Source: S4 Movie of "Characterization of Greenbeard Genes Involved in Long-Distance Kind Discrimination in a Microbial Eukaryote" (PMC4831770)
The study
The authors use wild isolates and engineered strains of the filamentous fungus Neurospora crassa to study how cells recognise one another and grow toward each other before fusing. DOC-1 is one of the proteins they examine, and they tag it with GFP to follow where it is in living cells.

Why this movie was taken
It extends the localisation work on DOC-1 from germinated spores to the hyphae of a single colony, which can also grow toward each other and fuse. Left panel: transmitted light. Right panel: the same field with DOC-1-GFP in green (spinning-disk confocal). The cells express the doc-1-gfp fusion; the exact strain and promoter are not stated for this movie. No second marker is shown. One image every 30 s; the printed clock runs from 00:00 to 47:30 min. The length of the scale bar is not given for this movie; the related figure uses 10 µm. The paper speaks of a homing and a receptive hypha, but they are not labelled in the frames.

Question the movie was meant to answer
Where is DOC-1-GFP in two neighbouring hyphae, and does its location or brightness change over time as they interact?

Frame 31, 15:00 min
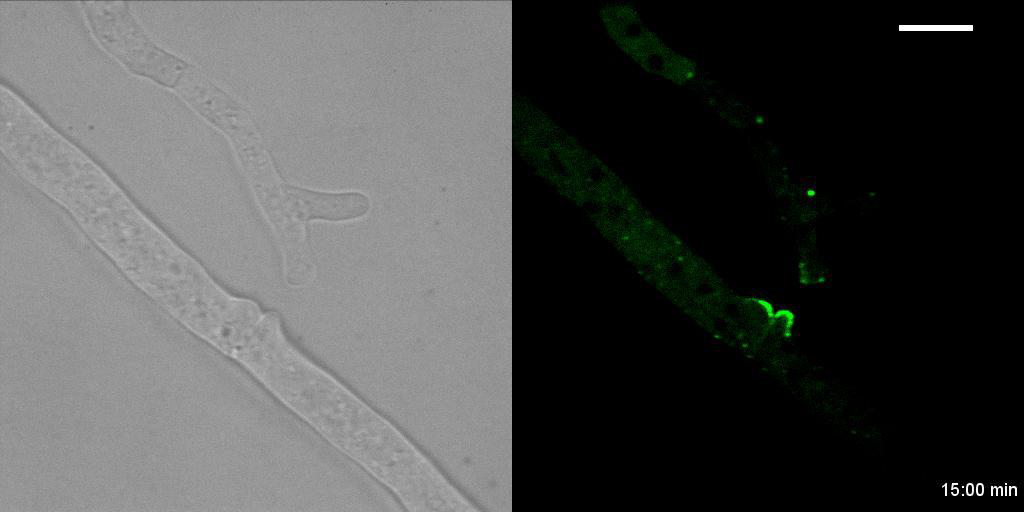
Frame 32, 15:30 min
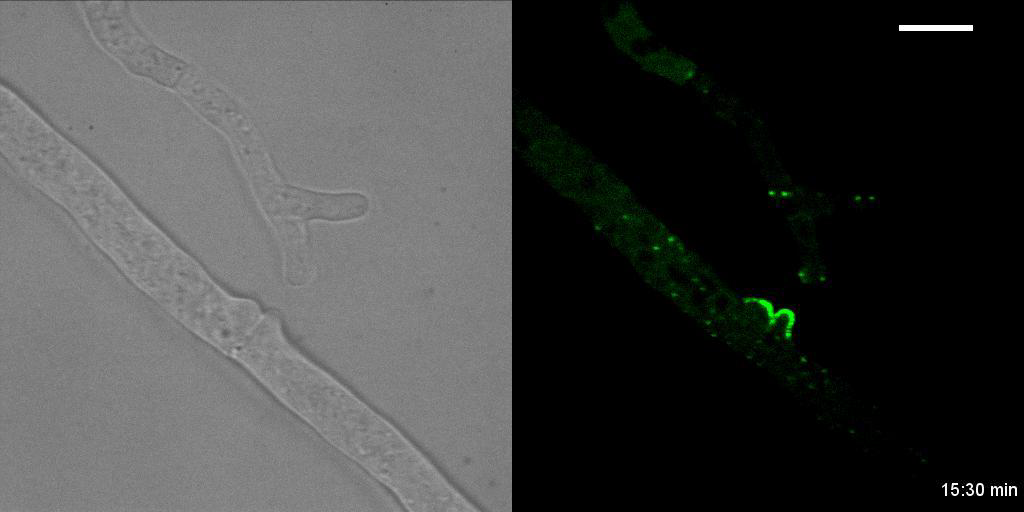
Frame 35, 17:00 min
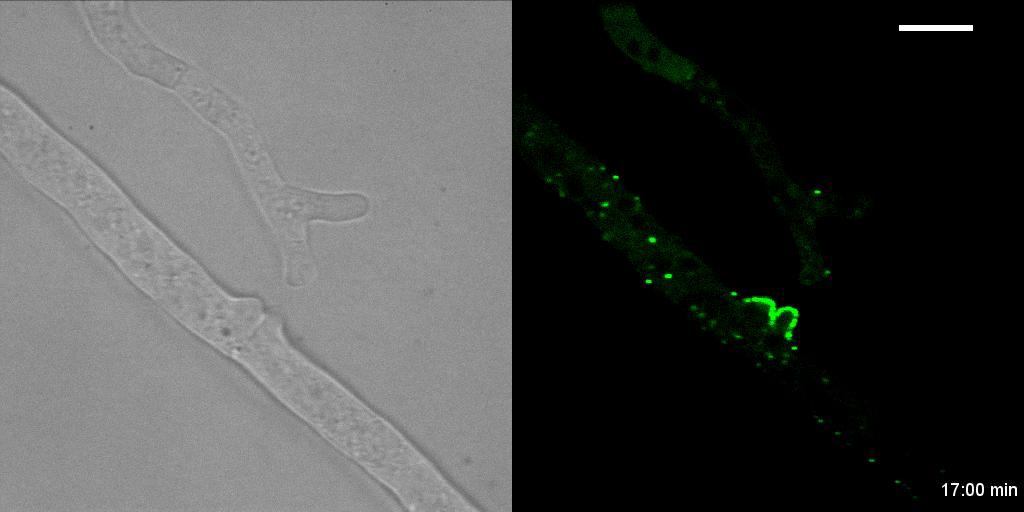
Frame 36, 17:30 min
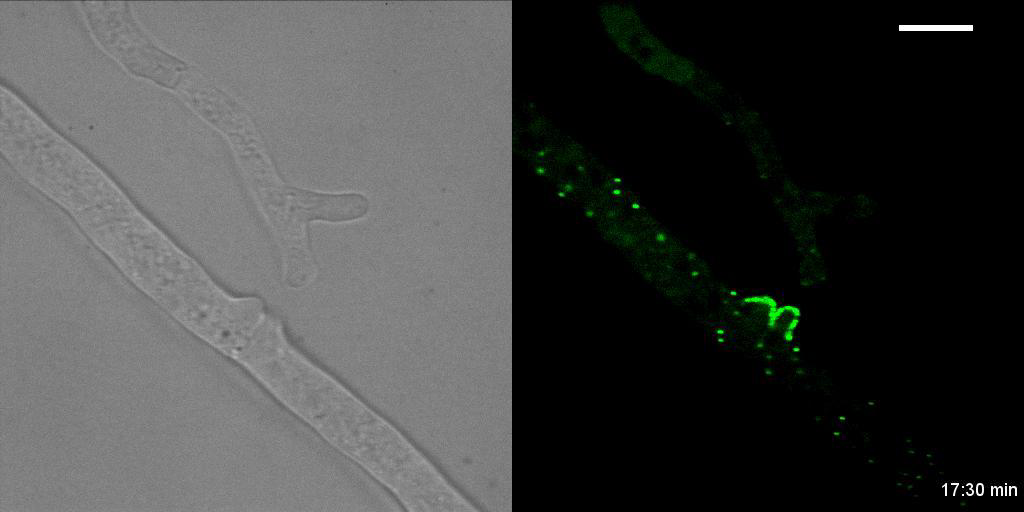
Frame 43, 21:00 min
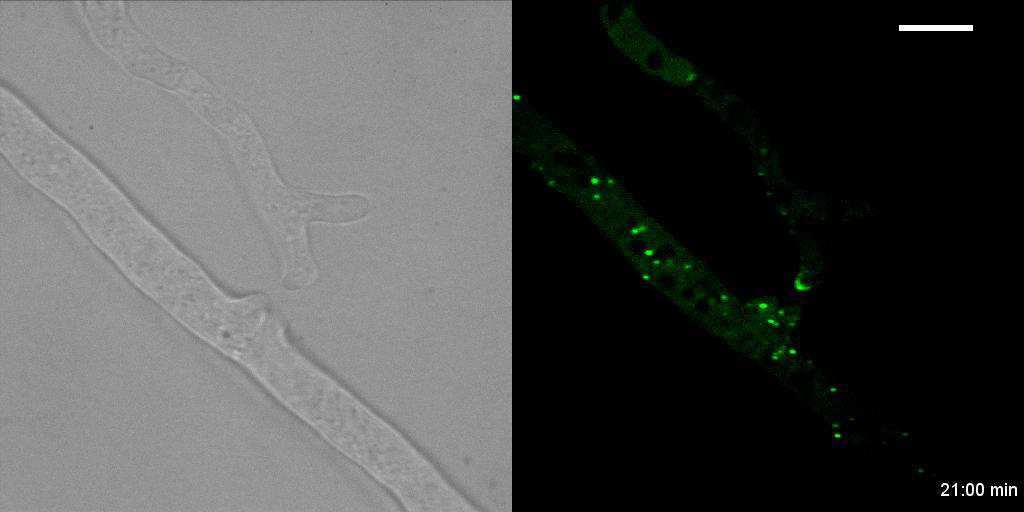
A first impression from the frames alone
Two compartments separated by a septum each build a receptive lobe and cycle DOC-1 together toward one partner tip. Seen: a lobe grows on each side of the cross-wall. DOC-1-GFP arcs appear on both lobes within the same image or two (13:00-13:30, 24:00), break into beads together (19:00, 29:30) and clear together (22:30, 32:00). The narrow tip shows the opposite state. Established: Neurospora septa usually have a pore, and MAK-2/HAM-5 signalling oscillates between fusion partners. Inference: two neighbouring compartments can act as one oscillating partner, either through the septal pore or because both read the same external signal. One tip facing two receptive outgrowths is an unusual geometry. It could show whether the oscillator belongs to a compartment, a hypha or a site.

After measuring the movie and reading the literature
Two cells across a cross-wall signal in step
In one filmed pair of fungal threads, the cells on both sides of a cross-wall bulged toward the same approaching tip and gathered and released a signalling protein nearly together, while before contact the tip did so in the opposite phase.

What is untested comes first: whether the septal pore is open, and whether the two sides influence each other at all, cannot be learned from this movie. Everything below concerns one pair of hyphae.

When two hyphae prepare to fuse, they take turns bringing a signalling complex to the facing membranes. Here a narrow tip approaches a wide hypha where the wide hypha has a cross-wall. By eye, the wall is present before any outgrowth and bulges then form on both sides, the proximal one first. An automatic wall score was inconclusive, highest in 2 of 7 frames, but DOC-1-GFP also draws a full-width line there in cycle 1. In the next two cycles it forms two arcs, one per bulge, which bead and clear at nearly the same time.

The two sides correlate best at zero lag (r=0.84, three cycles), and before contact the tip opposes both (about -0.76). They are not exactly synchronous. With ROI placement varied 80 times, the proximal side leads the rise in 2 of 3 cycles, by 1.1 and 0.8 min, in cycles of roughly 10 min. Three cycles show common phase; they do not show coupling.

The rhythm fills both compartments. Puncta start within 0.5 min of each other in 4 of 4 cycles and cytoplasmic signal runs in parallel (r=0.95), whereas the narrow hypha's basal segment does not follow (r=0.05). Against a simple single oscillator, puncta trail the lobes by 1-2 min, as they would if each lobe responded locally first.

The paper plots this movie as two partners only (S5A). Its Fig 4B shows a second pair with paired arcs at a septum-like line, both on at two times and both off at two, without comment; Fig 5 shows only germlings. The nearest published result, PMC4238974, had HAM-5 and MAK-2 oscillating at a receptive site near a septum, HAM-5 coordinated across more than six compartments, and septa sometimes restricting it. I could not view its figures.

I therefore confirm the observation and only partly support the interpretation. One shared domain through the pore is favoured (55%); separate reading of one external signal remains live (33%). What is left as new is the paired-outgrowth geometry and its small lag, in one pair: a modest new case of known behaviour.

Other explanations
1. Each compartment independently reads the same signal from the one tip, about 33%. For: arcs face the tip, lobes precede remote puncta by 1-2 min, and the proximal side leads the rise in 2 of 3 cycles. Against: near-identical cytoplasm traces (r=0.95), though a cell-wide response would give that too. Not excluded.

2. One compartment with an incomplete or false wall, about 8%. For: single plane, no stain, wall score highest in only 2 of 7 frames. Against: a wall visible by eye before outgrowth, and a full-width DOC-1 line that meets the cleft.

3. Focus or brightness cycles, under 2%. Against: the tip is in antiphase in the same frames, the narrow basal cytoplasm does not follow (r=0.05), and label changes from arc to beads.

4. Chance phase agreement, about 2%. Only three cycles in one pair; but Fig 4B's pair shows both arcs on or both off at 4 of 4 times.

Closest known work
PMC4238974 is nearest (opened by passages; its figures and movies could not be viewed). Same: HAM-5-GFP and MAK-2-mCherry oscillate at a receptive site near a septum and at sites surrounding it; HAM-5 cycles in coordination over more than six compartments and septa can restrict this. Differs: the passages read do not describe two outgrowths from two compartments meeting one tip, or the lag between them; its unseen figures may show it.
PMC13075794 (opened): several tips of a fused germling unit recruit EOP-1 simultaneously; no septum-flanking lobes.
PMC4239118 (opened): HAM-5 recruited to tips and septa in communicating hyphae; no paired lobes described.
PMC10522335 (opened): Arthrobotrys hyphae move from own rhythms to antiphase through shared medium; supports rival 1 in principle.
PMC6455062 (opened): review, nothing matching found.
Left as new: the paired-outgrowth geometry and its lag measurement, in one pair.

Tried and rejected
Progressive phase locking: the lag falls from cycle 1 to 2 and returns in cycle 3. Cycle 4 distal lead in the lobes: tip fluorescence lies in the ROI after contact. First puncta boxes were misplaced and read zero distal cytoplasm; replaced by traces along the axis. Automatic wall score: inconclusive, 2 of 7 frames. Cytoplasmic brightness step as a pore test: not used, since tilt and recruitment also make steps. A clean antiphase between narrow-hypha apical puncta and lobes was not found (r=-0.03 and -0.25); antiphase holds for the tip itself.

